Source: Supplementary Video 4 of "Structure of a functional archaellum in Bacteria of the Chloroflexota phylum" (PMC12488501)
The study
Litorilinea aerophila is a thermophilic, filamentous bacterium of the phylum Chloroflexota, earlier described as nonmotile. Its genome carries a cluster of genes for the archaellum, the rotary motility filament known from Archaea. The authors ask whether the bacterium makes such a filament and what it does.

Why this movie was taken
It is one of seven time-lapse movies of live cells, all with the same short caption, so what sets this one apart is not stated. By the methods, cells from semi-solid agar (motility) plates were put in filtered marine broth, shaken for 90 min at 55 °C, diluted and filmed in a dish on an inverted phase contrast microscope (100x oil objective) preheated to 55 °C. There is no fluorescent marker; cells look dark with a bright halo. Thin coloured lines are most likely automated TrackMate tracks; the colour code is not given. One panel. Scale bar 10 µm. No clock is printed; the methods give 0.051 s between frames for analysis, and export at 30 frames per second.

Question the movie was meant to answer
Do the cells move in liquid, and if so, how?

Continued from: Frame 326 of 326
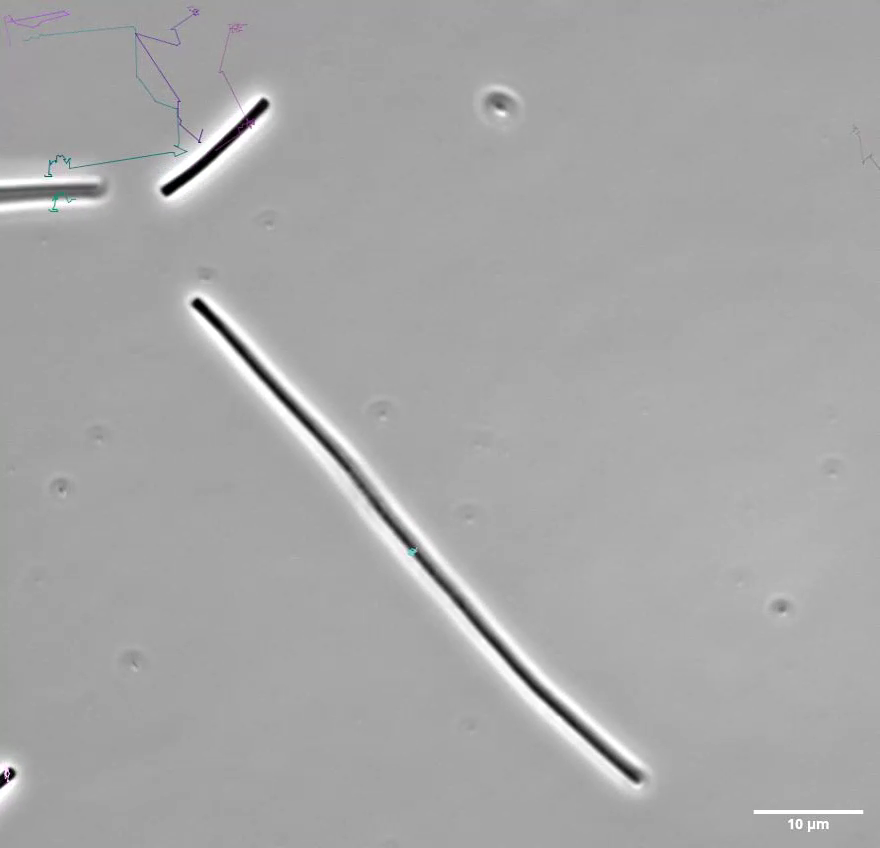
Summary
*Litorilinea aerophila* filaments swim intermittently in three dimensions at 55 °C, alternating axial thrust with pivoting. By about 0.6 s (at 0.051 s per frame), the 16 µm chain has advanced, halted and pivoted; at 1.1–1.3 s it runs briefly backward without turning round. It then mostly keeps one pole leading, reaches about 14 µm/s near 3.6 s, crosses the 60 µm filament from about 4 to 7.8 s, and swims about 15 µm further by 9.8 s. The 8 µm piece first mainly turns, then runs in bursts of up to 20 µm/s between about 4 and 7 s and dives out of focus. After 10 s other chains sweep through large angles. The 60 µm filament never travels: one end stays fixed while the other sways and ends about 4 µm away.

Viscosity stops bodies this small almost at once, so each run needs working thrust. Rotating archaella, ATP-driven in Archaea, could supply it, with off-centre force causing turns and counter-torque causing rolling. No such filament is visible here, but in this bacterium archaella have since been seen at cell poles (PMC13319060).

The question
The cells do move in liquid, and this movie answers that part clearly. The best evidence is the 16 µm chain's runs (frames 65–71 and 154–194), the small piece's runs (80–139), and neighbours moving in opposite directions (194–235). Over the first 4 s, step-by-step movements of different chains are largely uncorrelated, so flow is not the main cause, although it probably added to some steps. The speed, depth changes and turning do not suit gliding or twitching.

How they move is answered only partly. Swimming with runs, stalls, pivots and one brief reversal is shown, and the body probably rolls as it swims, which points to a rotary motor. That this motor is the archaellum is inferred; it needs electron microscopy, labelled filaments and archaellum mutants.

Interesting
First, the 16 µm chain's slight bow changes side regularly (frames 46–70), as if a stiff body rolled at 5–6 turns per second; in the first halt (7–12) it holds still. Other chains roll more slowly or unevenly, at roughly 1–3 turns per second. Confidence is fairly high for rolling, lower for its rate, which the frame interval limits. Faster imaging with an off-axis bead would give rate and handedness.

Second, the chain backs up without turning round for 0.15 s (frames 23–26), yet later keeps one pole leading for seconds. Motors at one pole may switch, as in haloarchaea (PMC2666748), or opposite poles may compete. The movement is clear, but it is a single event and its cause unknown. Imaging labelled archaella in live chains would separate these.

Third, the shortest chains are among the fastest, while the longest stays put. Breakage is known to shorten chains (PMC13319060) and might release motile units. Length alone need not stop swimming: in Supplementary Video 5 a chain of about 27 µm swims along its axis near 10 µm/s. The 60 µm chain's fixed end may simply be stuck to glass. Measure speed against length in many free chains on passivated glass.

